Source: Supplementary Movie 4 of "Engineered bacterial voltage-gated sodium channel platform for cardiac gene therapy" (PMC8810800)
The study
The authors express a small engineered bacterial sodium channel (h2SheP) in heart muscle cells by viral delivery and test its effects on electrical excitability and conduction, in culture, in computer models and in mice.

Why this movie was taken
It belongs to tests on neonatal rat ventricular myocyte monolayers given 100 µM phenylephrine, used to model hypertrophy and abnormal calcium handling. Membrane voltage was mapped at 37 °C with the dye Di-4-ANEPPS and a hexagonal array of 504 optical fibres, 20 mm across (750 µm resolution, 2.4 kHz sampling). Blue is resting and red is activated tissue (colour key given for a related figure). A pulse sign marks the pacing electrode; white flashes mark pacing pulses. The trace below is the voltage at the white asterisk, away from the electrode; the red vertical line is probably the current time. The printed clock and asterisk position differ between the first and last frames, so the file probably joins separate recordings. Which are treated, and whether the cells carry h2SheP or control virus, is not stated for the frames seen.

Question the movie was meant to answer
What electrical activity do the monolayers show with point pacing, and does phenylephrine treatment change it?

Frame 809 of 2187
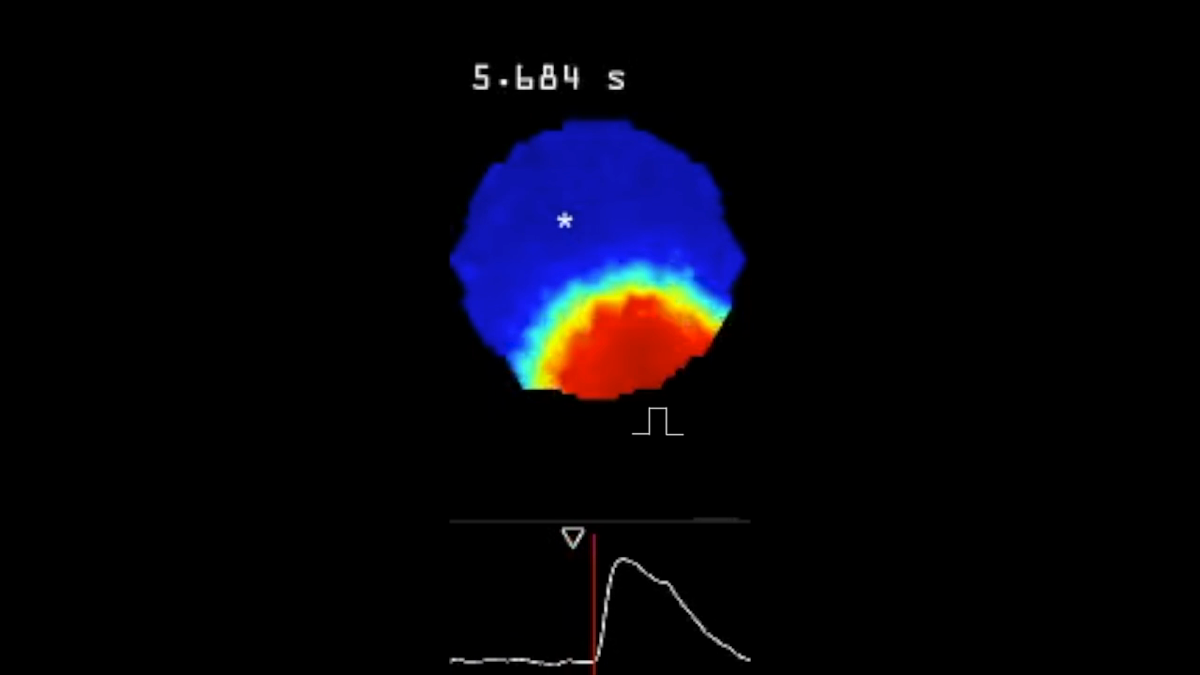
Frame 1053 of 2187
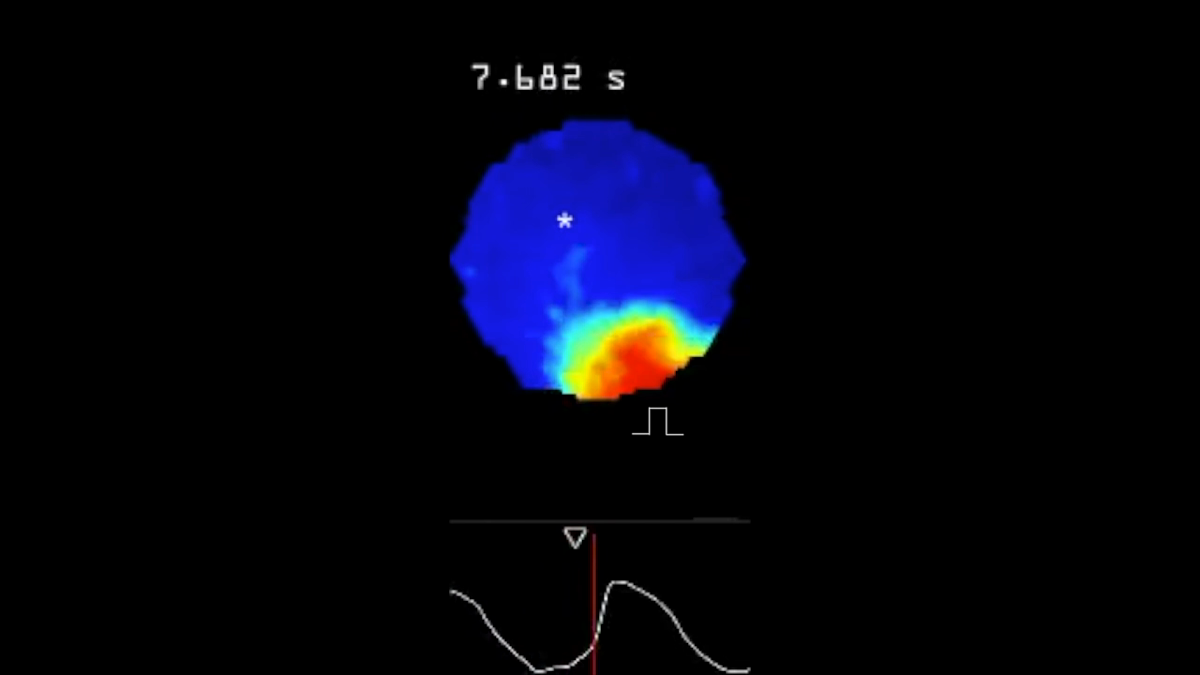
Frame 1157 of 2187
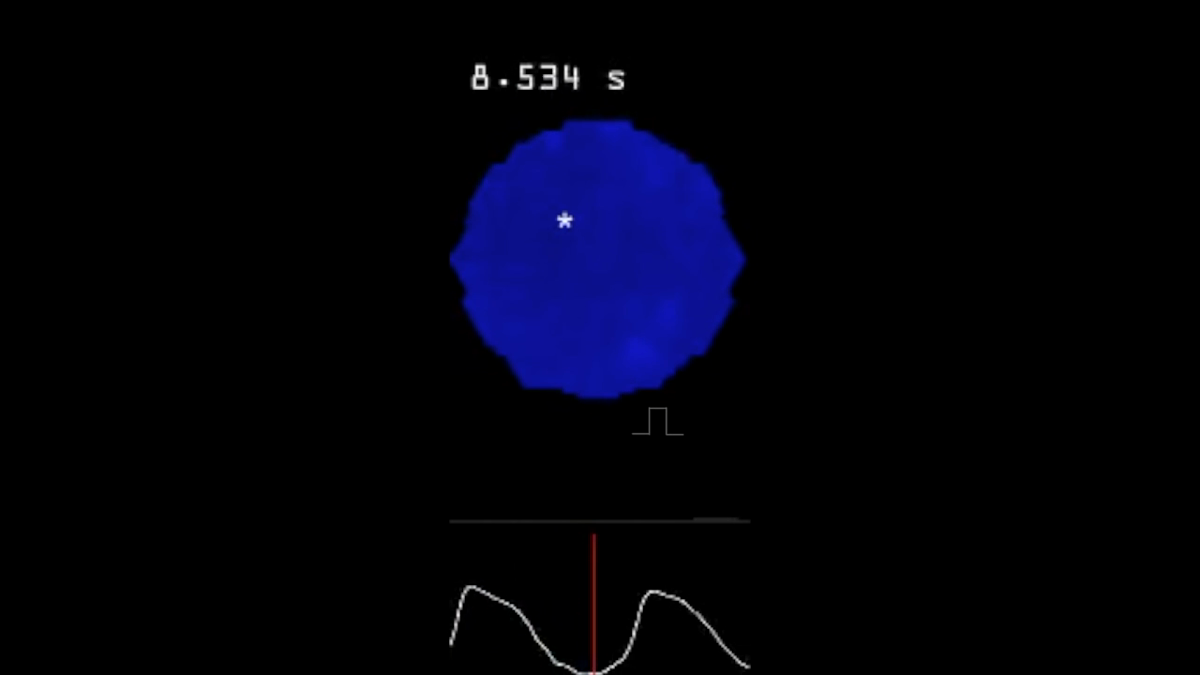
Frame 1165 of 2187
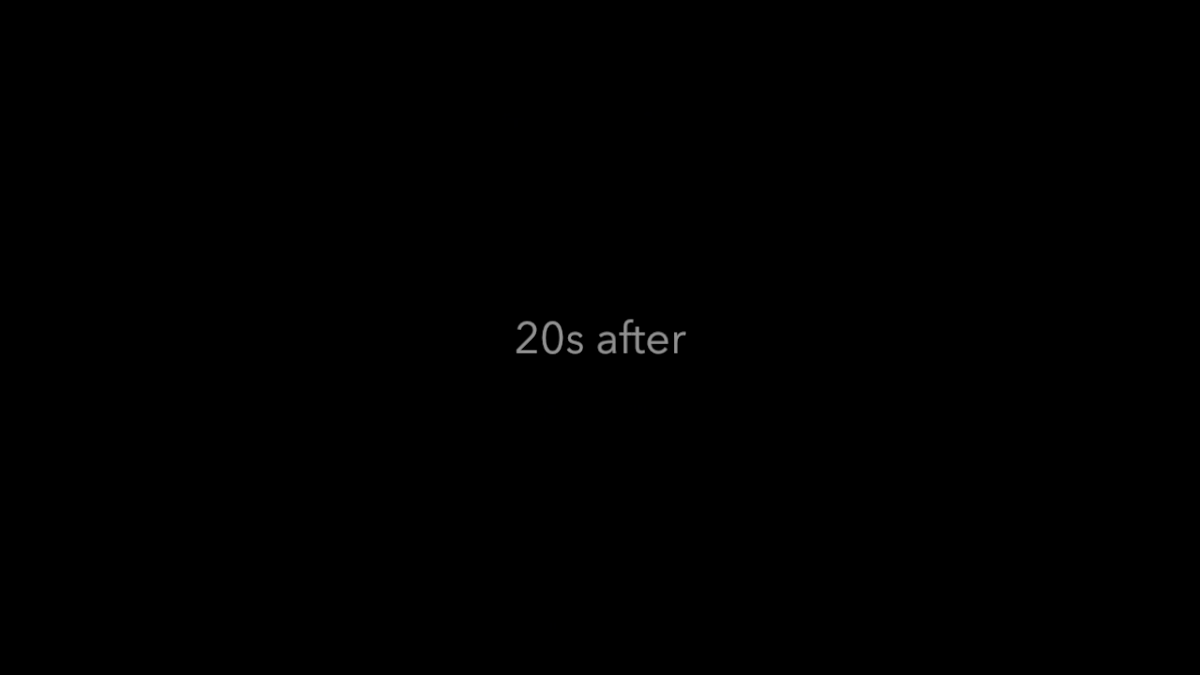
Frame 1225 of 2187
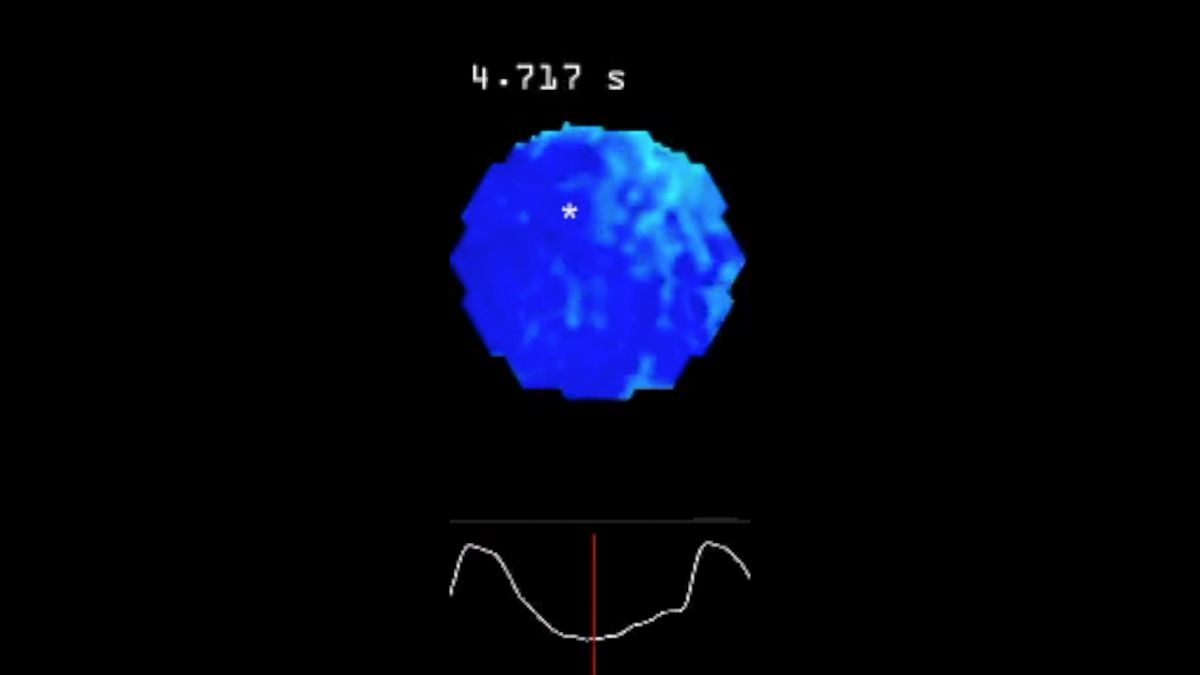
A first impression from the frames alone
The rhythm accelerates smoothly although its origin keeps moving and two paced beats fall inside it. Seen: upstrokes reach the recording site near 6.30, 6.70, 7.06, 7.38, 7.69, 8.00, 8.31 and 8.60 s, so intervals shrink from about 0.40 to 0.35 to 0.32 s and then hold near 0.30-0.31 s. The waves meanwhile come from the far margin, the electrode, an interior patch, a flank, electrode plus a probable second source, and the near margin. The beat with the 7.65 s pulse keeps almost the same spacing as its unpaced neighbours. Established: triggered activity often warms up as faster firing loads calcium stores. Inference: timing may be set by a recovery time shared across the sheet, probably that of calcium release, while small local differences decide which region reaches threshold first. One fixed pacemaker would be expected to keep its origin.

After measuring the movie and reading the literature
Extra heartbeats keep time while their source wanders
In two heart-cell sheets treated with phenylephrine, unprompted beats sped up from about 0.6 s to about 0.3 s apart even though the place where each beat began moved by millimetres; why the place moves was not shown.

The cause of this behaviour is untested: the movie has voltage only, with no calcium signal and no drug that blocks calcium release. What can be checked is the pattern, and it is there. In the first phenylephrine-treated sheet, beats at the recording site close up from 0.60 s to about 0.30 s. Mapping each beat shows that conduction delay does not create this (field-median intervals 0.618 to 0.302 s). The starting place moves from the far margin to the electrode, the interior, the left flank, the electrode and the lower field, though it settles in the lower half.

One part needs correcting. Pulses at 6.65 and 7.65 s both captured, so the 0.40 s gap belongs to the stimulator. The unpaced intervals are 0.618, 0.362, 0.325, 0.317 and 0.302 s: one large drop and a slow settling.

The second treated sheet does the same, from 0.553 to 0.288 s, with the origin crossing from top right to top left. That makes 2 of 2 onset recordings. The two late recordings have moving origins but lengthening intervals, and the one untreated recording shows only paced beats.

The first reader proposed a recovery delay shared across the sheet. If each wave restarted such a delay, the next beat should begin where the last wave arrived early. Against uniform chance, 13 beats seemed to follow this rule (mean rank 0.23). A fairer test shuffles the observed origins within each recording, and then it fades: p is 0.30 for all 15 beats and 0.12 for the 13; the late runs go the other way. Only a post hoc subset of nine onset beats gives p 0.03. In one striking case a pulse at the bottom is followed by an unpaced beat from the bottom, but this is 1 of 5 beats following a pulse; the other four began 6-15 mm from the paced site.

The observation is therefore confirmed and the interpretation undecided. Afterdepolarisations arising at several places with similar delays fit best, helped by a slow rise and one failed hump in a late recording. Independent local foci remain a real alternative. Each interval follows the previous one closely (rho 0.87), but a time trend gives the same result.

The paper reports triggered focal arrhythmias and plots their incidence in Supplementary Fig. 10, not their timing or origin. Simulated foci at sites of longest recovery and synchronised release in trabeculae are the nearest work opened. What remains is a description in two sheets. Single pulses at several sites with calcium mapping would decide it.

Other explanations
(a) One fixed pacemaker inside the field: not supported, 2%. Origins of unpaced beats differ by millimetres to about 15 mm in all four PE recordings.

(b) Several independent or locally favoured foci, whichever is fastest winning, with no shared delay: 25%. For: sites recur (top left in PE2), origin ranks are not distinguishable from shuffled sites overall (p 0.30), and 2 of 3 later post-pulse beats return nearer the last unpaced site. Against: intervals from different sites are similar.

(c) Reentry or waves entering from outside the field: 8%. For: many origins are at the margin and tissue beyond the array is unseen. Against: the field is quiescent between waves and one origin is central (frame 977).

(d) Enhanced automaticity rather than DADs: 10%. Against: runs follow pacing, incidence is zero without PE (Supplementary Fig. 10f), and a failed hump is seen; voltage alone cannot exclude it. In the early run of PE sheet 1 the pre-upstroke lift was small (mostly 0-0.03 of the colour scale), which gives no direct support for sheet-wide DADs there.

(e) Conduction delay, display or splicing artefact: not supported. Mapping removes delay, trace and disc agree, the clock is continuous in the segment, and thresholds of 0.4-0.6 move intervals by a few ms.

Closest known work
Nearest opened: PMC6687119 (Colman 2019, passages read). Simulated tissue: after reentry ends, the focal beat arises exactly or approximately where time since last activation is longest, and repeated rapid foci can occur. Same: focal activity whose site depends on recovery. Differs: simulation and reentry; my data do not establish that rule in these sheets.

PMC6062622 (Slabaugh 2018, passages read): rat trabeculae in isoproterenol and caffeine; neighbouring myocytes synchronise spontaneous calcium release, first event 310 ± 4 ms after the twitch; timed RyR2 recovery proposed. Same: similar delay across cells. Differs: no voltage map of origins over a sheet.

PMC5644204 (passages read): origins of spontaneous beats in NRVM cultures, no beat-to-beat shift in the passages read. PMC13710728 (passages read): EAD-driven triggered activity and acceleration in engineered tissue. PMC3656860: opening only, not opened. PMC3690898 could not be opened. The earlier PE-culture study by Pijnappels and colleagues named in the review file was not found.

Left as new: only a measured description, in two PE sheets, of acceleration to about 0.3 s with an origin that moves between beats.

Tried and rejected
Origin-rank rule: looked strong against uniform chance, not supported against within-recording shuffles except in one post hoc subset. Transfer of the origin by a pulse: 1 of 5. Jump size as a determinant of interval: no clear relation. Sheet-wide lift in the early PE sheet 1 run: too small and uneven. The 0.40 s interval as spontaneous warm-up: rejected, a stimulus ended it. First PE2 maps had a bad mask and were redone (a check replaced by).

